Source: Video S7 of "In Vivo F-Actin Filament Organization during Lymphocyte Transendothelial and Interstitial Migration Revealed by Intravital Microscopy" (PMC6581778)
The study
The authors use confocal intravital microscopy of the inguinal lymph node in living mice to film naive lymphocytes leaving the blood through high endothelial venules (HEVs) and moving in the tissue, and to follow F-actin inside them.

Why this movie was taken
It looks at an HEV pocket, a place at the vessel wall outside the endothelium where lymphocytes that have crossed it can be found. Lymphocytes from LifeAct-GFP mice were injected intravenously into a wild-type mouse with a resting (non-inflamed) lymph node; no drug is mentioned. Green: LifeAct-GFP, which binds F-actin, in transferred lymphocytes only; host cells carry no GFP. Violet: Alexa Fluor 647 anti-PECAM-1 antibody, marking the HEV endothelium. Single panel, a transverse slice through an HEV segment, about 75X. One image per 30 s for about 40 min; the printed clock runs from 0:00:00 to 0:39:42. Scale bar 6 µm. Neither the paper nor the frames label which side of the violet wall is the lumen.

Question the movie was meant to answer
What happens, over time, to the lymphocytes in a pocket at the HEV wall, to the pocket itself, and to the cells' F-actin signal?

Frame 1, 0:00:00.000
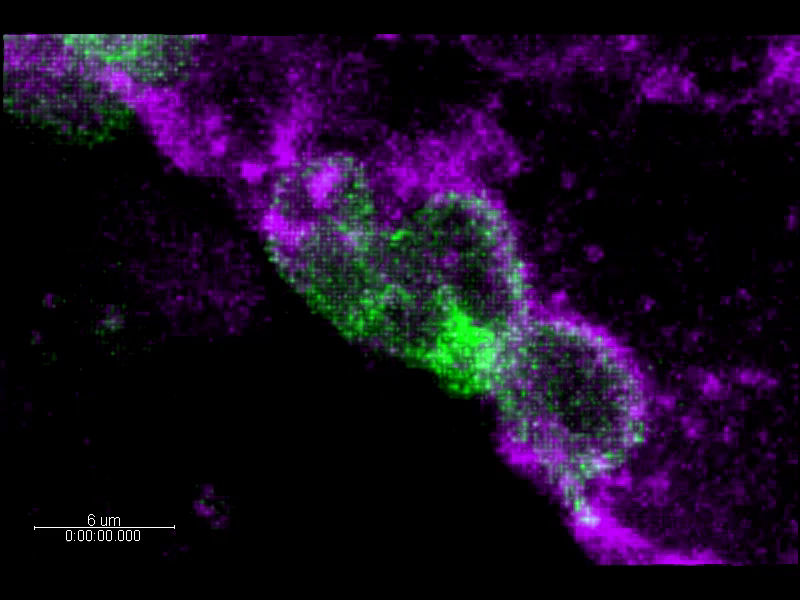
High endothelial venules are where naive lymphocytes leave the blood for the lymph node. In general, these cells roll on the endothelium, stop in response to chemokine and integrin signals, then squeeze across by remodelling their actin cortex. Other work shows they often gather in pockets between the endothelium and its basement membrane and pericyte sheath before entering the tissue. The movie asks how long lymphocytes stay in such a pocket, whether it empties or refills, and how their F-actin changes as they move.

At the start the pocket is occupied: about three transferred lymphocytes, each roughly 5-6 µm across, lie packed along the wall, with part of another farther along it. PECAM-1 curves closely around the outer contour of the end cell and continues along the wall beyond it, so the endothelium appears to be moulded around the cells. On the opposite face, part of the cluster has little PECAM-1 cover. Which face meets the lumen remains unresolved.

Most of the lymphocytes have a thin F-actin rim around a dim centre, probably the nucleus. LifeAct is far denser in one patch between the middle and end cells, on the less covered face. This may be a contracting rear, a protrusion or overlapping cortices; only movement will tell.

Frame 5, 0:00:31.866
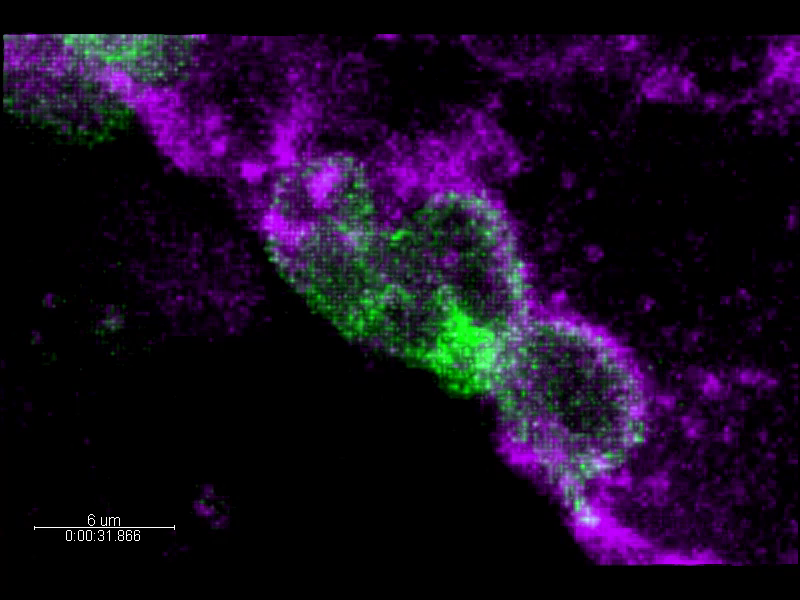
The lymphocytes and the endothelium around them show no change over these 32 s. The three cells keep their outlines, the dense LifeAct patch stays between the middle and end cells, and PECAM-1 still hugs the end cell.

This stillness says little about the biology. Even the fine speckle within the F-actin rims repeats, although a living cortex, in which filaments typically turn over within seconds to tens of seconds, should look slightly different in a fresh image. With one image per 30 s, this is probably the same acquisition held while the clock runs. It therefore cannot show that the cells are arrested, or whether the F-actin patch is a stable contracting rear, a protrusion or overlapping cortices.

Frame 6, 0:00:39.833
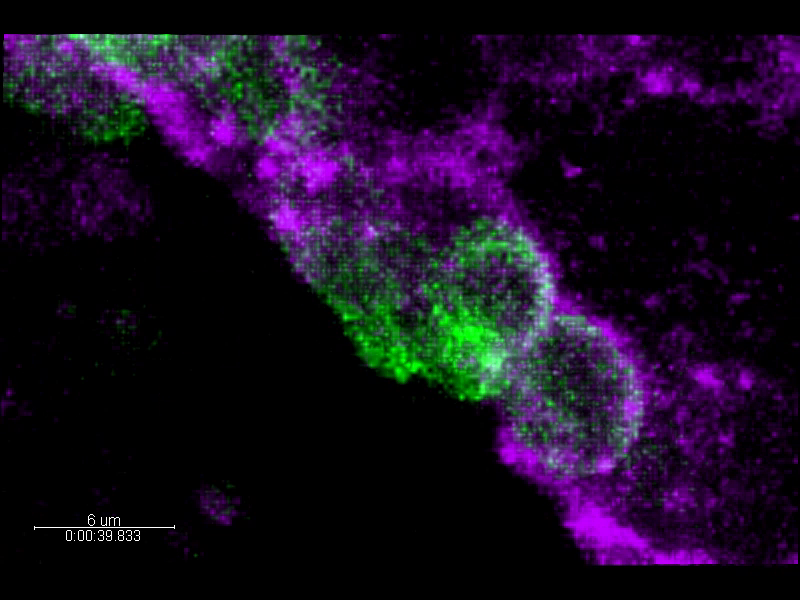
The lymphocytes are alive and changing shape inside the pocket, although none has left it. The middle cell rounds up and shifts about 1 µm toward the end cell, with PECAM-1 still closely following its outer side. The end cell holds its place but loses the thin F-actin extension that ran along the wall, probably by retracting it, though the extension could have slipped out of the slice.

The first cell's F-actin rim fades on the side toward the PECAM-1-rich tissue, while LifeAct strengthens and bulges slightly along the less covered face. The dense patch is therefore no longer confined to the contact between the middle and end cells, so overlapping cortices alone explain it less well; a protrusion or a contracting cortex remains possible.

Farther along the wall, more LifeAct signal appears, probably another lymphocyte moving up or entering the plane. The real interval is probably nearer one 30 s acquisition than the clock's 8 s, so I would not calculate speeds.

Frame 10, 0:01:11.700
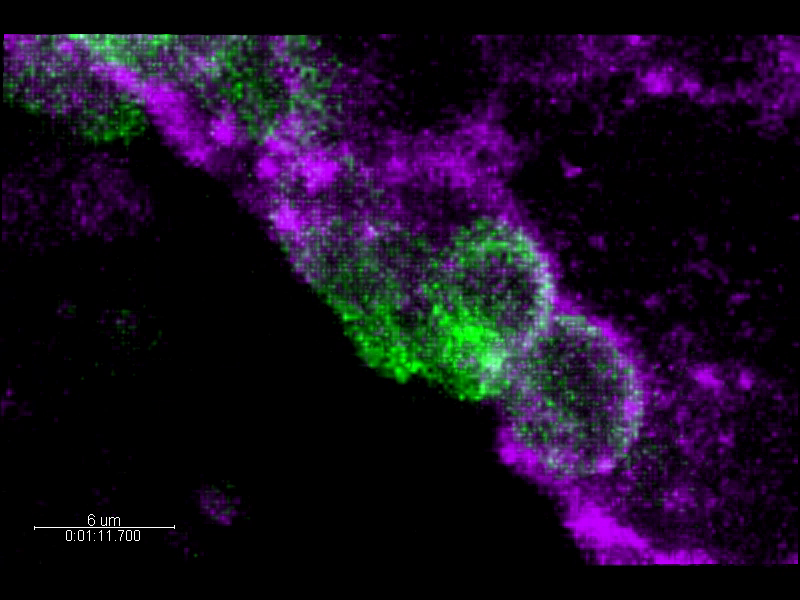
The lymphocytes, their F-actin and the endothelium around them show no new change. All three cells keep their outlines, the dense LifeAct band stays on the less covered face of the first and middle cells, and PECAM-1 still follows the outer sides of the middle and end cells. Because even the fine speckle in the F-actin rims repeats, this is probably one acquisition held again, so it cannot show that the cells have paused or that the actin band is stable.

The repeat does support reading the last shape change as one step of about 30 s. The middle cell's shift of about 1 µm would then be roughly 2 µm/min, well below the 10 µm/min or more typical of naive T cells crawling through lymph node tissue. One step is too little to call the cell confined, and movement out of the slice would be missed.

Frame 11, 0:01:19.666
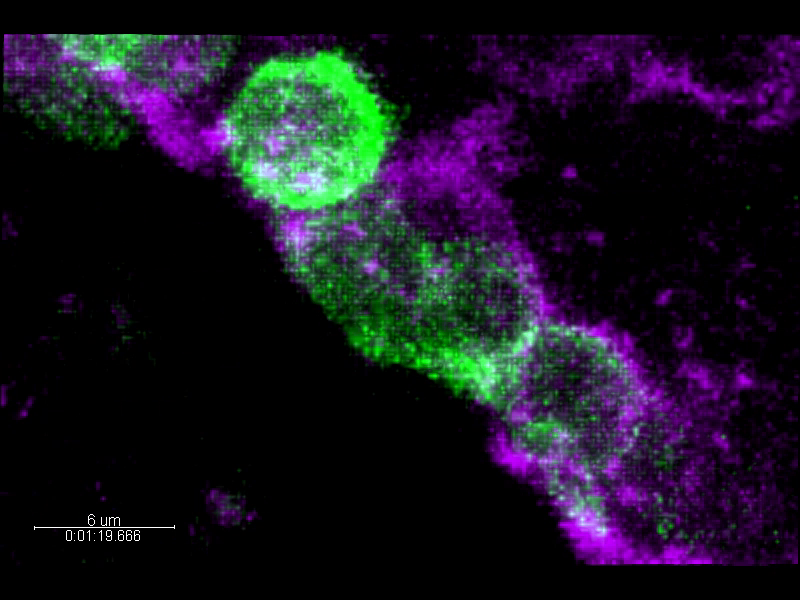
A fourth lymphocyte now lies against the wall beside the pocket's first cell. It is almost round, about 7 µm across, with a much thicker, denser LifeAct rim than its neighbours. It was absent as a defined cell one step earlier, when only diffuse LifeAct signal lay there, so it either arrived within about 30 s or moved into the slice. Roundness fits a cell newly stopped on the endothelium, but could also belong to one pausing beneath it. PECAM-1 overlaps its wall-side edge, showing close contact but not whether it has crossed.

The pocket cells stay, but their F-actin redistributes: the dense band on the less covered face of the first and middle cells dims and its bulge flattens, favouring a transient protrusion or contraction over a stable rear. The end cell regains LifeAct signal along the wall beyond it, probably by re-extending, which suggests that it is probing in place rather than leaving.

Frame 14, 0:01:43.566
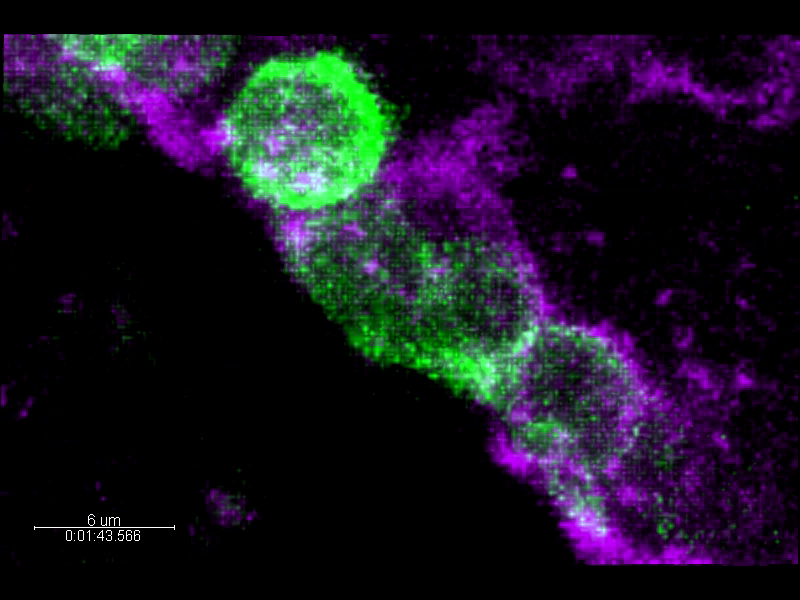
The round fourth lymphocyte, its three neighbours in the pocket and the PECAM-1-marked endothelium show no new change over these 24 s. The fine speckle in the F-actin rims repeats again, so this is probably the same acquisition still held. It cannot show that the newcomer has stopped, nor that its cortex is stable.

The held view does show that the fourth cell's F-actin is uneven, with the LifeAct rim thickest on the side away from the PECAM-1 overlap. That could be an early rear or a broad protrusion, and only its next movement can separate them. Its greater overall brightness may reflect more cortical F-actin, but higher LifeAct-GFP expression or a more central slice would look the same.

The two real changes so far are about 40 s apart on the clock, against the stated 30 s, so the middle cell's earlier shift is better given as roughly 1.5-2 µm/min.

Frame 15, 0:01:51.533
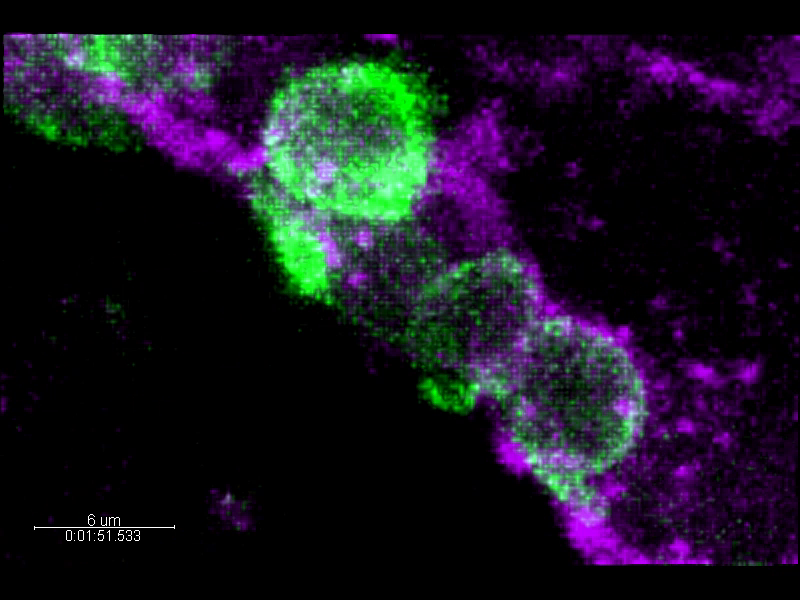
The fourth lymphocyte is crawling rather than arrested: in one real step of about 32 s it moves nearly 2 µm from the wall's less covered edge, roughly 3-3.5 µm/min. It heads broadly toward the side where LifeAct was thickest, which favours a broad actin-rich front over a contracting rear. Its dense F-actin now spreads over the faces touching the first cell and the PECAM-1-rich tissue, so its cortex is being rebuilt as it moves.

A dense F-actin lobe, about 2 by 3 µm, appears on the less covered face, joined to the fourth cell's wall side by a dimmer strip. It may be a trailing uropod, but PECAM-1 partly separates it from the first cell, so another lymphocyte entering the slice is equally possible.

The first cell's LifeAct fades strongly, through actin loss or leaving the plane. The middle and end cells become rounder with clearer rims; between them, the old actin band shrinks to a small knob, probably a retracting protrusion or tail.

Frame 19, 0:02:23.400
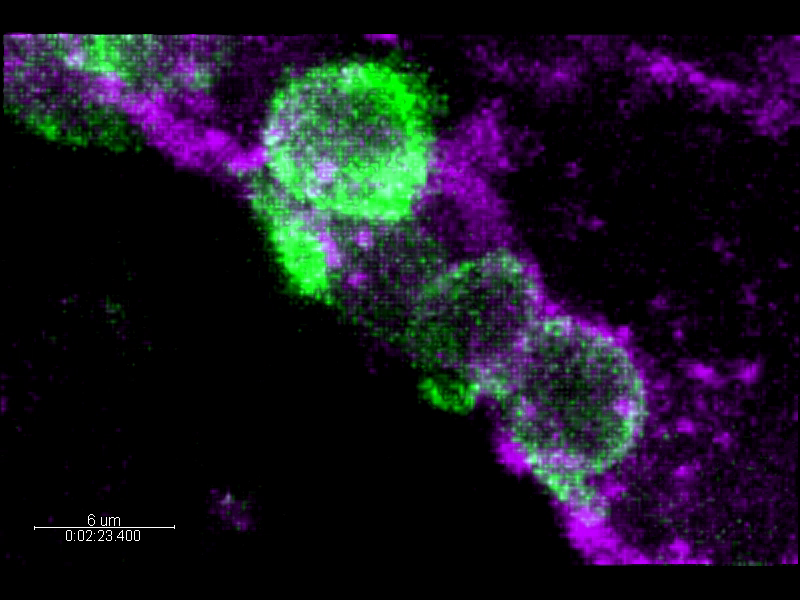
The lymphocytes and the PECAM-1-marked endothelium show no new change over these 32 s. The fourth cell, the dense F-actin lobe and the small knob between the middle and end cells all repeat down to the fine speckle, so this is probably the same acquisition still held. It cannot show that the fourth cell has stopped, or tell whether the lobe is its uropod or another cell. Calling that cell "crawling" was also too firm, because a single 2 µm displacement could be a shape change or a shift through the slice.

The held view does show that PECAM-1 reaches the fourth cell on one side and resumes on the other, with little between them along its outer face. The cell may lie in a gap it is crossing, but endothelium passing out of the slice would look the same. The end cell, by contrast, has PECAM-1 along its outer side and at its base.

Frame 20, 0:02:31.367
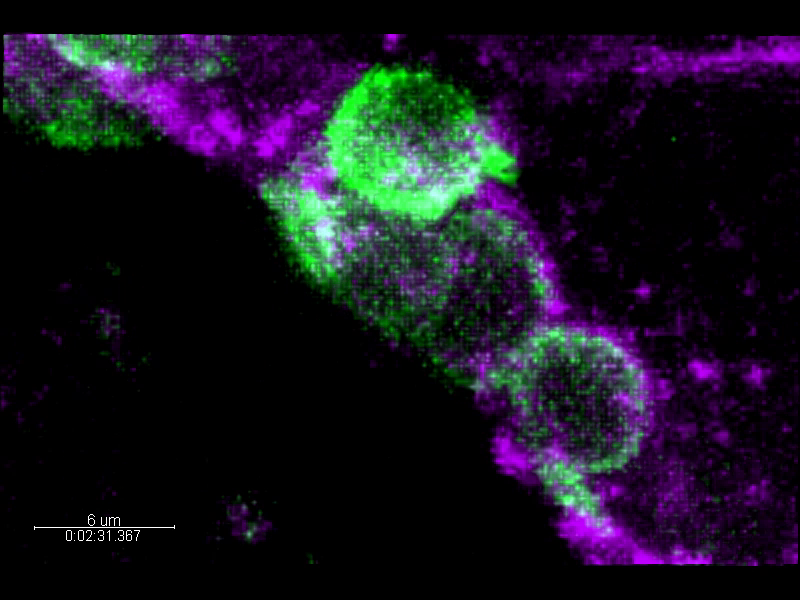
The fourth lymphocyte is migrating, not just changing shape: it moves about 2.3 µm farther from the wall's less covered edge, its second step in broadly the same direction, while the end cell barely shifts. Over the roughly 40 s since the last real change, that is about 3.5 µm/min. A short, dense F-actin spike now points from its advancing side into the PECAM-1-rich border, probably a probing protrusion, while its thickest cortex lies along the trailing side and the face touching its neighbours, where contraction could help push it forward.

PECAM-1 now occupies part of the space it left. The endothelium may be closing behind it, but a slice shift is possible, so crossing remains unproven.

The F-actin lobe stays behind, dimmer and more spread, so my uropod suggestion looks less likely; it probably belongs to the first cell or another lymphocyte. The middle cell widens toward the fourth, the actin knob vanishes, and the end cell's strip along the wall lengthens, consistent with probing in place.

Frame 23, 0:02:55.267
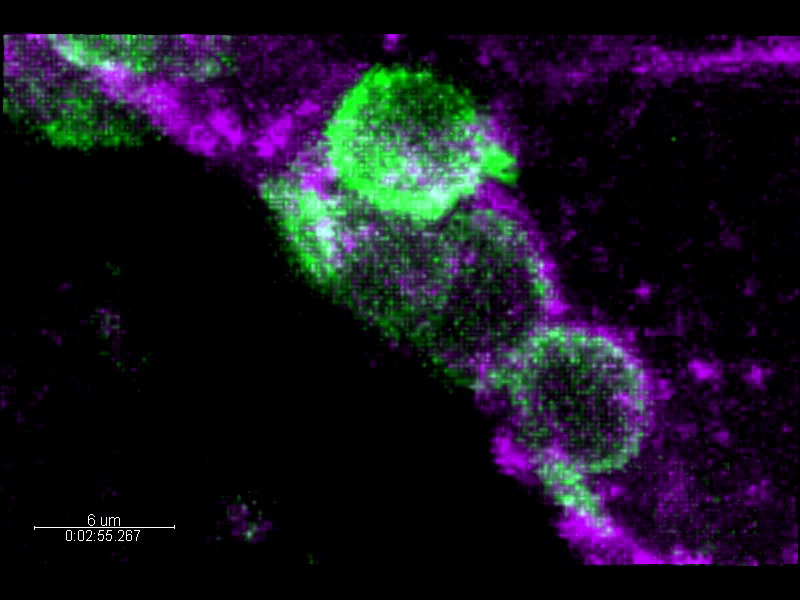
The lymphocytes and the PECAM-1-marked endothelium show no new change over these 24 s. The fourth cell, its F-actin spike and the end cell's strip along the wall all repeat down to the fine speckle, so this is probably the same acquisition still held. It cannot show that the fourth cell has paused or that its spike is stable.

The held view does place the spike more exactly: it sits where the fourth cell meets the end of the PECAM-1 line that runs over the middle and end cells, while the fourth cell's outermost face has little PECAM-1. The cell may therefore be probing the edge of an endothelial gap, though the endothelium could simply leave the slice there. Because the spike points partly along the wall rather than straight along the cell's path, calling its side "advancing" was too firm; it may be a lateral protrusion.

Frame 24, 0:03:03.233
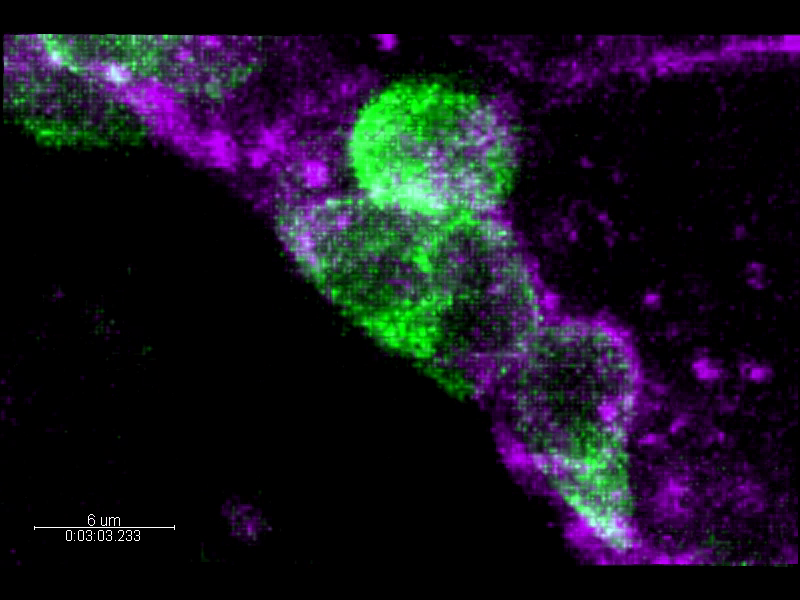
The lymphocytes are repolarising in different ways. The fourth cell advances again, about 1.2 µm in 32 s (roughly 2.3 µm/min, slower than before), and turns along the endothelium toward its F-actin spike. The spike disappears and the cell body now reaches where its tip was, so my suggestion of a merely lateral protrusion looks less likely. LifeAct stays densest on the trailing side and the contact with its neighbours, while PECAM-1 overlaps the front, where F-actin is sparser; crossing remains unproven.

The end cell changes most: its narrow strip swells into a tapering, F-actin-rich wedge along the wall, making it nearly 10 µm long, while the rim of its round part dims. This goes beyond probing in place, but the wedge could be a leading protrusion or a uropod.

The earlier lobe fades as LifeAct rises at the other end of the first cell's less covered face and along its contact with the middle cell. The lobe therefore probably belonged to the first cell's shifting cortex, although a slice change could contribute.

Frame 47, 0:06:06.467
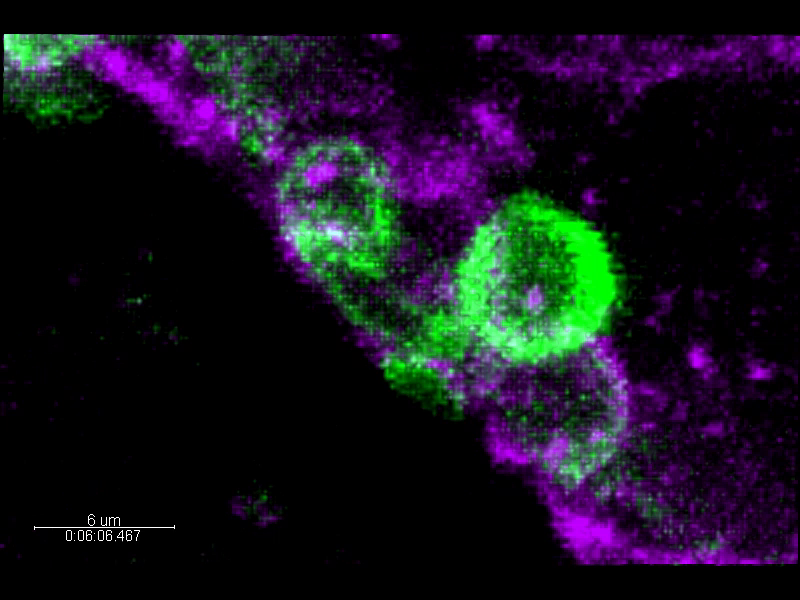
The fourth lymphocyte migrates in bursts, pausing and then running along the wall. It stays within about 2 µm for some two minutes, even stepping back by about 1 µm, while its F-actin cap shifts around the cortex; it then moves about 2 µm in one acquisition and nearly 4 µm in the next (roughly 6 µm/min). It now lies against the end cell, with its thickest LifeAct crescent on the face away from the wall. Because that face is oblique to its path, a simple front or rear is unlikely. PECAM-1 barely covers its outer face, whereas the end cell keeps a strong PECAM-1 outline, so the two probably lie on opposite sides of the endothelium; crossing by the fourth cell is not seen.

The end cell's wedge does not simply retract: it thins by about 3:43, swells again by about 5:30 and then withdraws as the cell rounds up. Repeated extension from the same place argues against a uropod and favours a protrusion that probes along the wall and fails to carry the cell with it.

The first and middle cells lose their close packing: a small rounded cell, probably the first, stands apart, joined by a thin strand to actin patches. The middle cell's outline is lost, so it may have deformed or left the slice; the pocket has not emptied.

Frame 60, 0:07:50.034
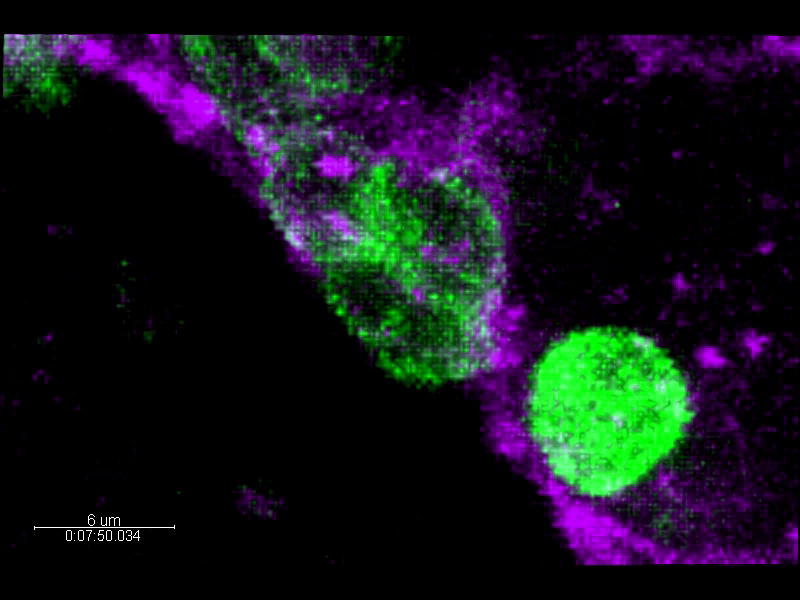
The fourth lymphocyte passes the end cell and separates from the pocket. It moves about 6.5 µm along the wall, fastest midway (roughly 5 µm/min), then slows. PECAM-1 now runs between it and the pocket cells, so they appear to lie on opposite faces of the endothelium. If the dark space it borders is the lumen, it may be crawling along the blood side, perhaps after leaving a gap; I had leaned too much toward outward crossing. LifeAct spreads from a crescent to the whole profile, probably partly because the slice now grazes its cortex.

The end cell shrinks to a remnant beneath it and then disappears along with its PECAM-1 outline, so this end of the pocket may have emptied and flattened, or left the slice.

The remaining pocket stays full: about three dim-rimmed cells repack, one rounding up near the fourth cell's former place under a close PECAM-1 cover. The middle cell is therefore probably still present, though identities are uncertain. More F-actin outlines farther along the wall suggest another arriving lymphocyte.

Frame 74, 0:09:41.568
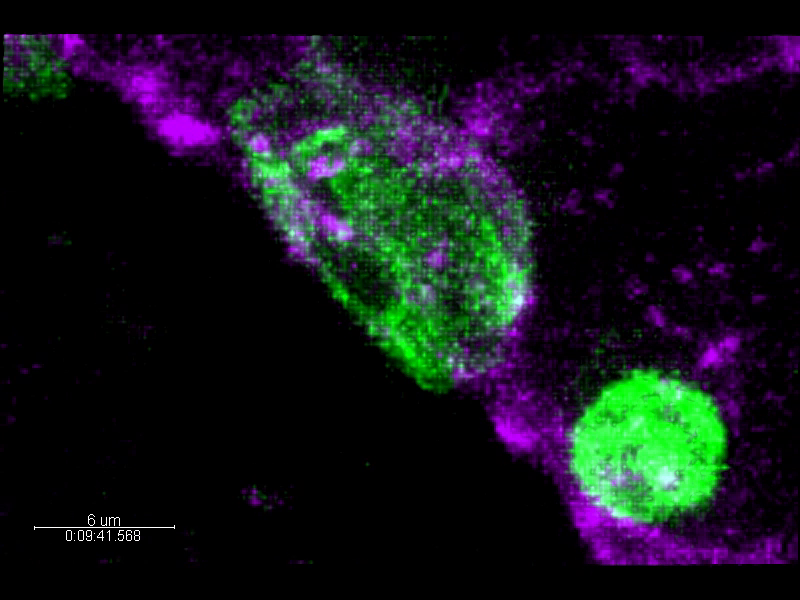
The fourth lymphocyte slows almost to a stop on the PECAM-1-lined wall. It advances about 1.5 µm, then 0.7 µm, then barely moves, while its gap from the pocket more than doubles, from about 1.5 to nearly 4 µm. It stays round, about 7 µm across, with no lasting front or tail, as expected of a cell attached but not strongly polarised. A dim centre, probably the nucleus, appears within a thick LifeAct rim and then fills again. This supports the slice grazing its cortex more than a whole-cell rise in F-actin.

The pocket stays occupied and its lymphocytes keep rearranging. Two cells briefly meet along a straight F-actin line, probably their apposed cortices, but that boundary then blurs as they shift or overlap. PECAM-1 follows the outer side as it bulges by nearly 1 µm, so the endothelium probably yields to the cells. LifeAct over the pocket rises by about a quarter and finally strengthens along the less covered face, without visible exit. The suspected arrival farther along forms a granular mass, shrinks to a dense patch, then gives way to new outlines; entry into the pocket remains unproven.

